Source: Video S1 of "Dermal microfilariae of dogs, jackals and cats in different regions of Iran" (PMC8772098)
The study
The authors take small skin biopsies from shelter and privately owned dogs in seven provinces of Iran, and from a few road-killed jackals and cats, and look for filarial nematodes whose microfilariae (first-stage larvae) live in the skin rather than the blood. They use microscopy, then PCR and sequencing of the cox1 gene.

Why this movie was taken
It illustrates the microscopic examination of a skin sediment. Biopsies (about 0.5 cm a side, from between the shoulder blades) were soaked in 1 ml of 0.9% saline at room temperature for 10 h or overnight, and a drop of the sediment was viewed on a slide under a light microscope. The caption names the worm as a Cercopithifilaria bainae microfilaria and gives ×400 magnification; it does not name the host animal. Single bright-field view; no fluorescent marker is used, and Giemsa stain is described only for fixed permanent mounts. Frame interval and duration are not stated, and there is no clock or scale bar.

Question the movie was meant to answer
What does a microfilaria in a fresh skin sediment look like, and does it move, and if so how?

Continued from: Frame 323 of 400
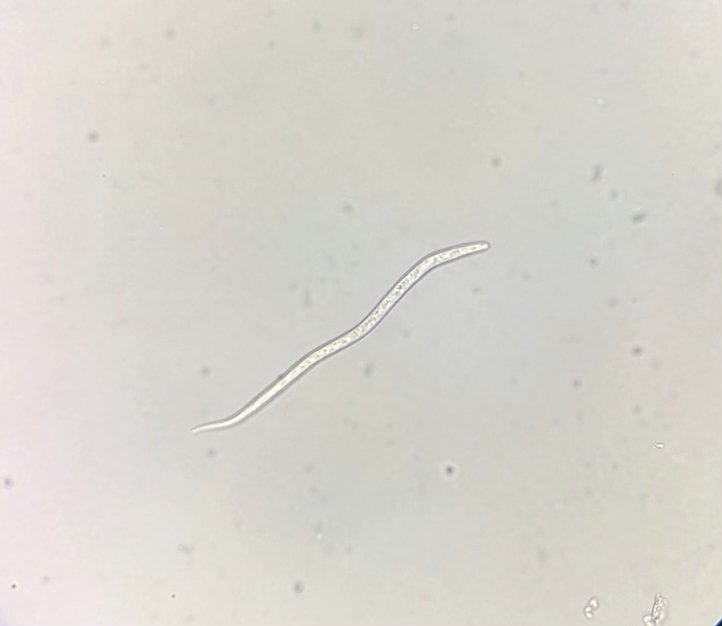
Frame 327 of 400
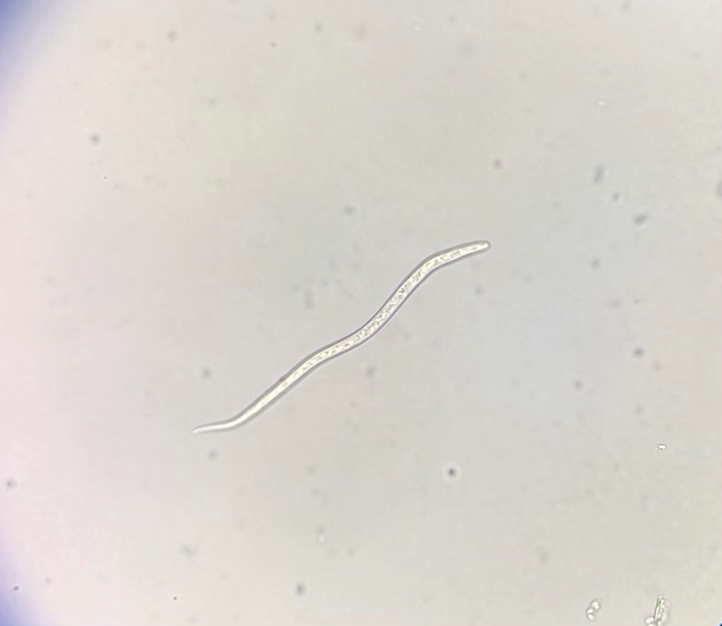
The larva mostly holds its posture over these four frames, keeping the reverse curve in the mid-trunk between the neck and rear bends and the smaller opposite curve at the tail. Allowing for the small drift of the debris, the head and tail may edge outward as the mid-trunk shifts slightly the other way. That would fit outer-side muscle still shortening weakly around the reverse curve, but the difference is near the limit of what can be resolved. The darkening at the edge of the field comes from the camera or the optics, not the worm.

The tail's latest inward swing does not visibly continue, so its quick back-and-forth has paused or slowed. The alternating bends persist without springing straight, which fits low sustained tension in separate stretches of muscle, though recoil through viscous saline may be too slow to show in so few frames. No bend clearly travels along the body, and the larva makes no measurable headway.

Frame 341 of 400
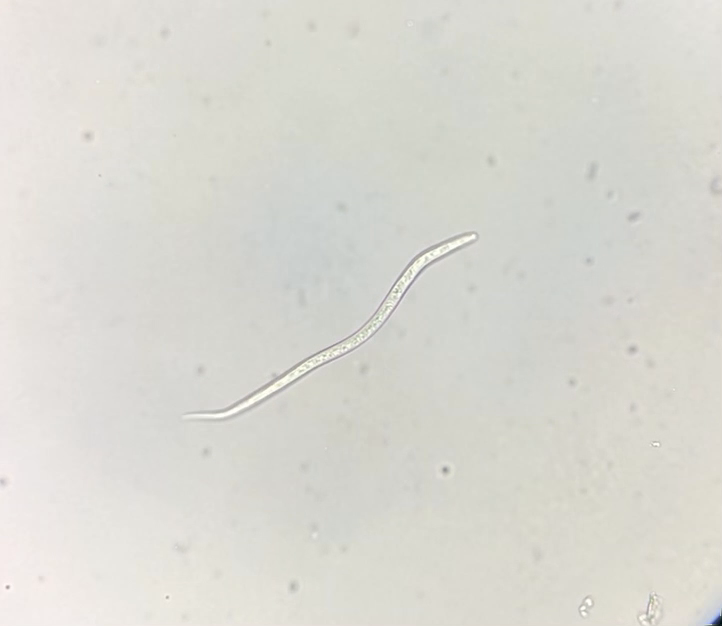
The larva deepens the reverse curve in its mid-trunk in two quick steps, the second probably from outer-side muscle shortening there. In the first, at frame 330, the rear bend falls from about 10 to 3 degrees within a frame and both ends jump outward; the reverse curve itself does not change, so this is another sudden release of the rear trunk. The rear bend then partly rebuilds. In the second, across frames 338 to 340, the reverse curve itself sharpens while the rear bend eases again. Head and tail swing outward, the tail farther, and the mid-trunk moves the other way.

The tail bend persists and perhaps deepens slightly, and the neck bend changes little. Recoil could flatten the rear bend but should not strengthen the curve ahead of it, so separate regional control again seems likely. The rear release has now recurred often enough to count as a habit of this larva, although a threshold in muscle control and a sticking, slipping rear trunk remain equally possible. The outward tail swing may partly follow from the trunk's reshaping, without new tail contraction. There is no travelling wave, and the larva makes no clear headway.

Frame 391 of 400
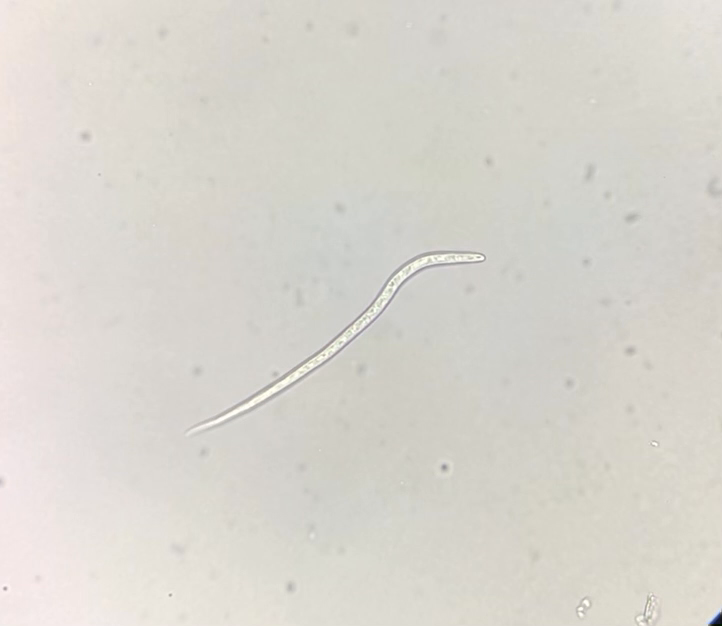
The larva deepens its reverse mid-trunk curve and its neck bend together, then lets the reverse curve go in sudden steps while keeping the neck bent. The reverse curve jumps from about 23 to 30 degrees at frame 348 and is strongest, about 34 degrees, near frame 358, while the neck rounds from about 32 to 41 degrees the other way. Outer-side muscle in the mid-trunk and inner-side muscle behind the head are therefore probably active at the same time. Meanwhile the rear bend disappears and the tail bend opens, so the rear half straightens.

Across frames 362 to 364 the reverse curve drops by about a third, with the mid-trunk briefly seen in two positions, and the head dips inward. A second inward swing, from about frame 374 to 383 with its sharpest step at frame 379, leaves the reverse curve shallow and then nearly stops. The debris barely shifts. These abrupt drops resemble the earlier rear-trunk releases, now in the mid-trunk, so sudden letting go is not confined to one place.

The neck holds and rounds slightly more, to about 46 degrees, so muscle there probably stays tense. What remains of the reverse curve is centred near its old position, with no sign of a travelling wave. The larva still makes no clear headway.

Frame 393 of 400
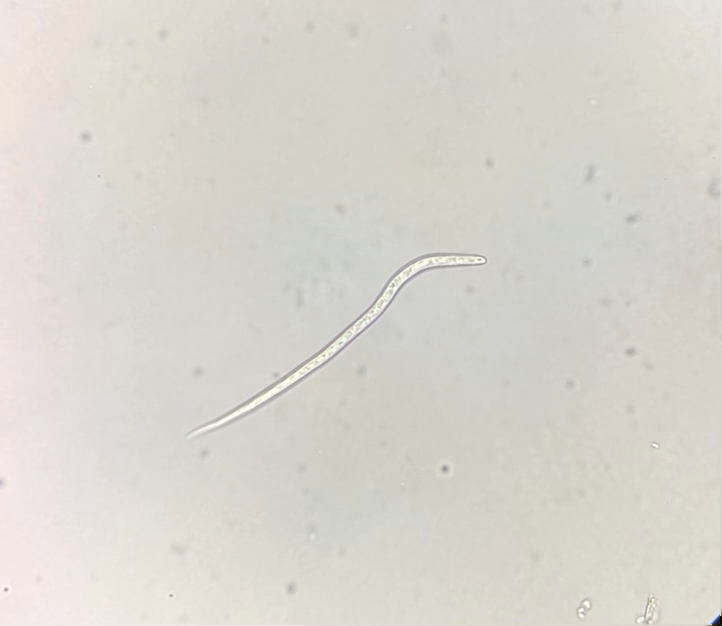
The larva essentially holds its posture over these two frames, with the rounded neck bend, the faint reverse curve behind it and the nearly straight rear trunk all still in place. Head and tail may dip very slightly farther inward than the small drift of the debris would carry them. If real, this would fit inner-side muscle still shortening weakly or outer-side muscle still easing, at the end of the last inward swing, but the difference is near the limit of what can be resolved.

The neck bend does not visibly spring back, so muscle there may be holding tension, although recoil through viscous saline could be too slow to see in so short a time. The larva makes no measurable headway.

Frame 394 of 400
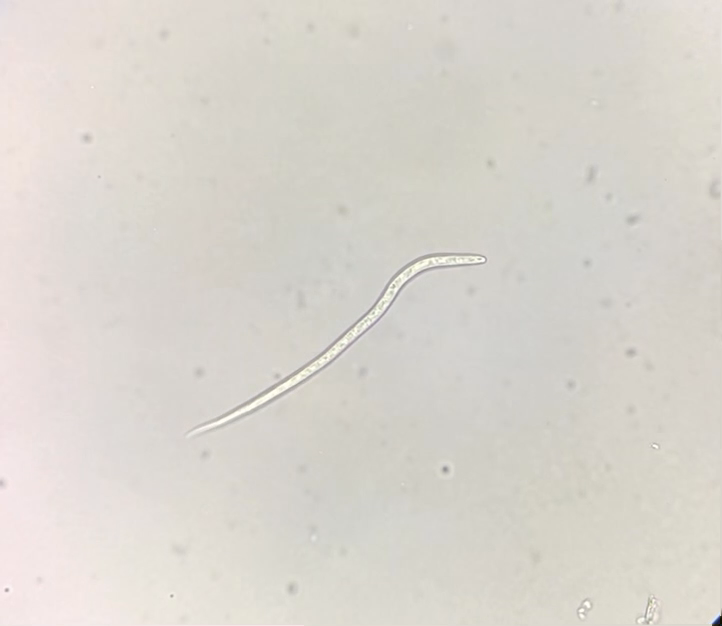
The larva keeps almost the same posture over this single frame, with the rounded neck bend and the reverse curve behind it still in place. At most, the head and tail edge outward against the slight drift of the debris, and the rear trunk, nearly straight before, takes on a very shallow curve in the reverse direction. If real, outer-side muscle may be starting to shorten there as the inward stroke ends, much as earlier strokes reversed. That would also weaken the previous note's suggestion of continuing inward movement.

The difference is near the limit of resolution, and the video's image refresh between these frames could produce a step this small, so it does not yet count as a new stroke. The neck bend still does not spring back, which fits held muscle tension but cannot exclude slow recoil. The larva makes no headway.

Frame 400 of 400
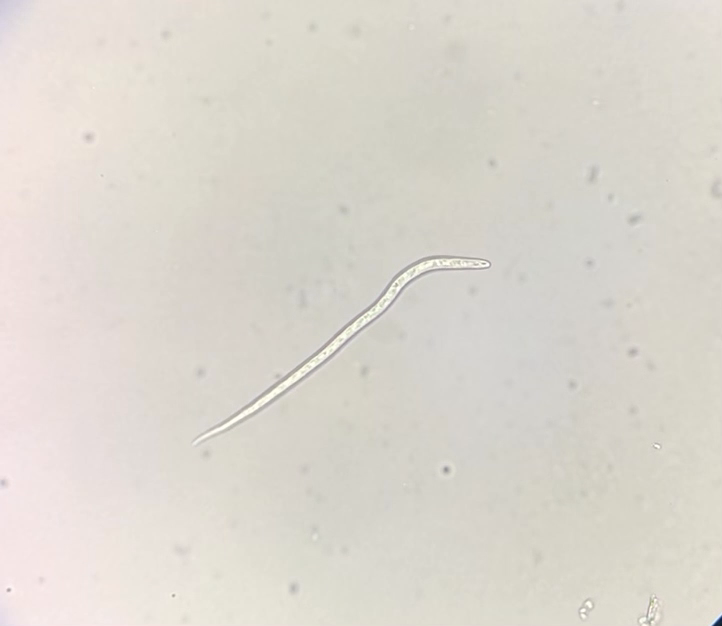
The larva resumes its inward swing, probably as outer-side muscle in the middle and rear trunk eases. Head and tail swing inward relative to the debris by about the same amount, roughly 2% of body length, mostly between frames 396 and 398, and the middle of the trunk shifts slightly outward. The shallow reverse curve in the middle and rear trunk flattens to about half, while the neck bend keeps its size. This contradicts the previous note's tentative suggestion that a new outward stroke was starting.

Elastic recoil could straighten the trunk in this way without any new contraction. It would not keep the neck bent while the rest straightens, so the neck probably holds tension or has a curved resting shape.

Over the movie, the larva flexes to both sides and repeatedly reverses, showing that it is alive with working body-wall muscle. It mixes slow bending with sudden releases, most often of the rear bend. Its bends form mostly in place, without a clear travelling wave or headway.

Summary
The larva moves by changing the tension of longitudinal body-wall muscle on either side of a pressurised, elastic body; the cuticle and internal pressure help restore its shape. No frame rate is given, so times are frame numbers. It begins in a shallow S and bends only slightly until about frame 94. It then curls into a broad arch, strongest near frame 145, breaks this into shorter bends by frame 169, and uncurls to a shallow S by frame 200. By frame 251 it has bent the opposite way with a strong tail curl, which tightens until about frame 284 and opens quickly at frame 287. A reverse curve in the mid-trunk then strengthens, peaking near frame 358 while the neck also rounds. The reverse curve drops away by frame 383, but the neck stays bent to frame 400.

Two speeds of movement run through this. A bend about two-thirds of the way to the tail builds slowly and then drops by roughly 7 to 16 degrees within one or two frames, at frames 148, 184, 217, 233, 316 and 330, and both ends usually jump with it. The debris does not jump, so missing frames are unlikely. Head and mid-trunk move in opposite directions, as expected of a body bending itself.

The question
The movie answers this clearly for movement and partly for appearance. The microfilaria is slender, smooth-outlined and turgid, with a rounded end, probably the head, a tapering tail and granular contents (frame 1). It is about 29 times as long as it is wide. That fits published *C. bainae* microfilariae, 170 to 197 µm long and flattened, seen on their broad face (PMC3655055), but unstained anatomy cannot confirm the species. It moves by slow bending to both sides, broken by sudden jerks. Live *C. bainae* microfilariae have been described as making slow tail movements (PMC3655055); this one also flexes its whole trunk. No clear travelling wave appears, and the body centre shifts along its axis by no more than about 1% of body length relative to debris, with almost no net change. Actual speed cannot be measured, and one larva cannot show what is typical.

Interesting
1. The rear bend loads slowly and releases suddenly, again and again. A threshold in muscle control could do this: in *C. elegans*, muscle activity switches within about 0.1 s and straightening is faster than bending (PMC8560089). A rear trunk that sticks to the glass and slips could do the same. I am confident of the pattern, not the cause. Timed high-speed recordings on plain and non-stick glass, or of larvae held clear of the glass, would separate these.

2. The neck bends to the same side in every posture shown, even when the trunk reverses, but its size varies about twofold (about 20 degrees near frame 251, 46 near frame 391). This could be a resting curve with muscle tone added. Comparing many larvae before and after muscle relaxation would test it.

3. The larva bends mostly in place. During the arch, curvature peaks first in the mid-trunk (near frame 131), then just ahead of it (149), then at the neck (155), so the only ordered shift is headward, though it is seen once. Cooling, saline, hours outside the host or the lack of a solid matrix to push against may explain the lack of headway. I am sure about the lack of headway and unsure why. Timed recordings at skin temperature, in saline and in collagen gel, with fresh and stored larvae, would test this.

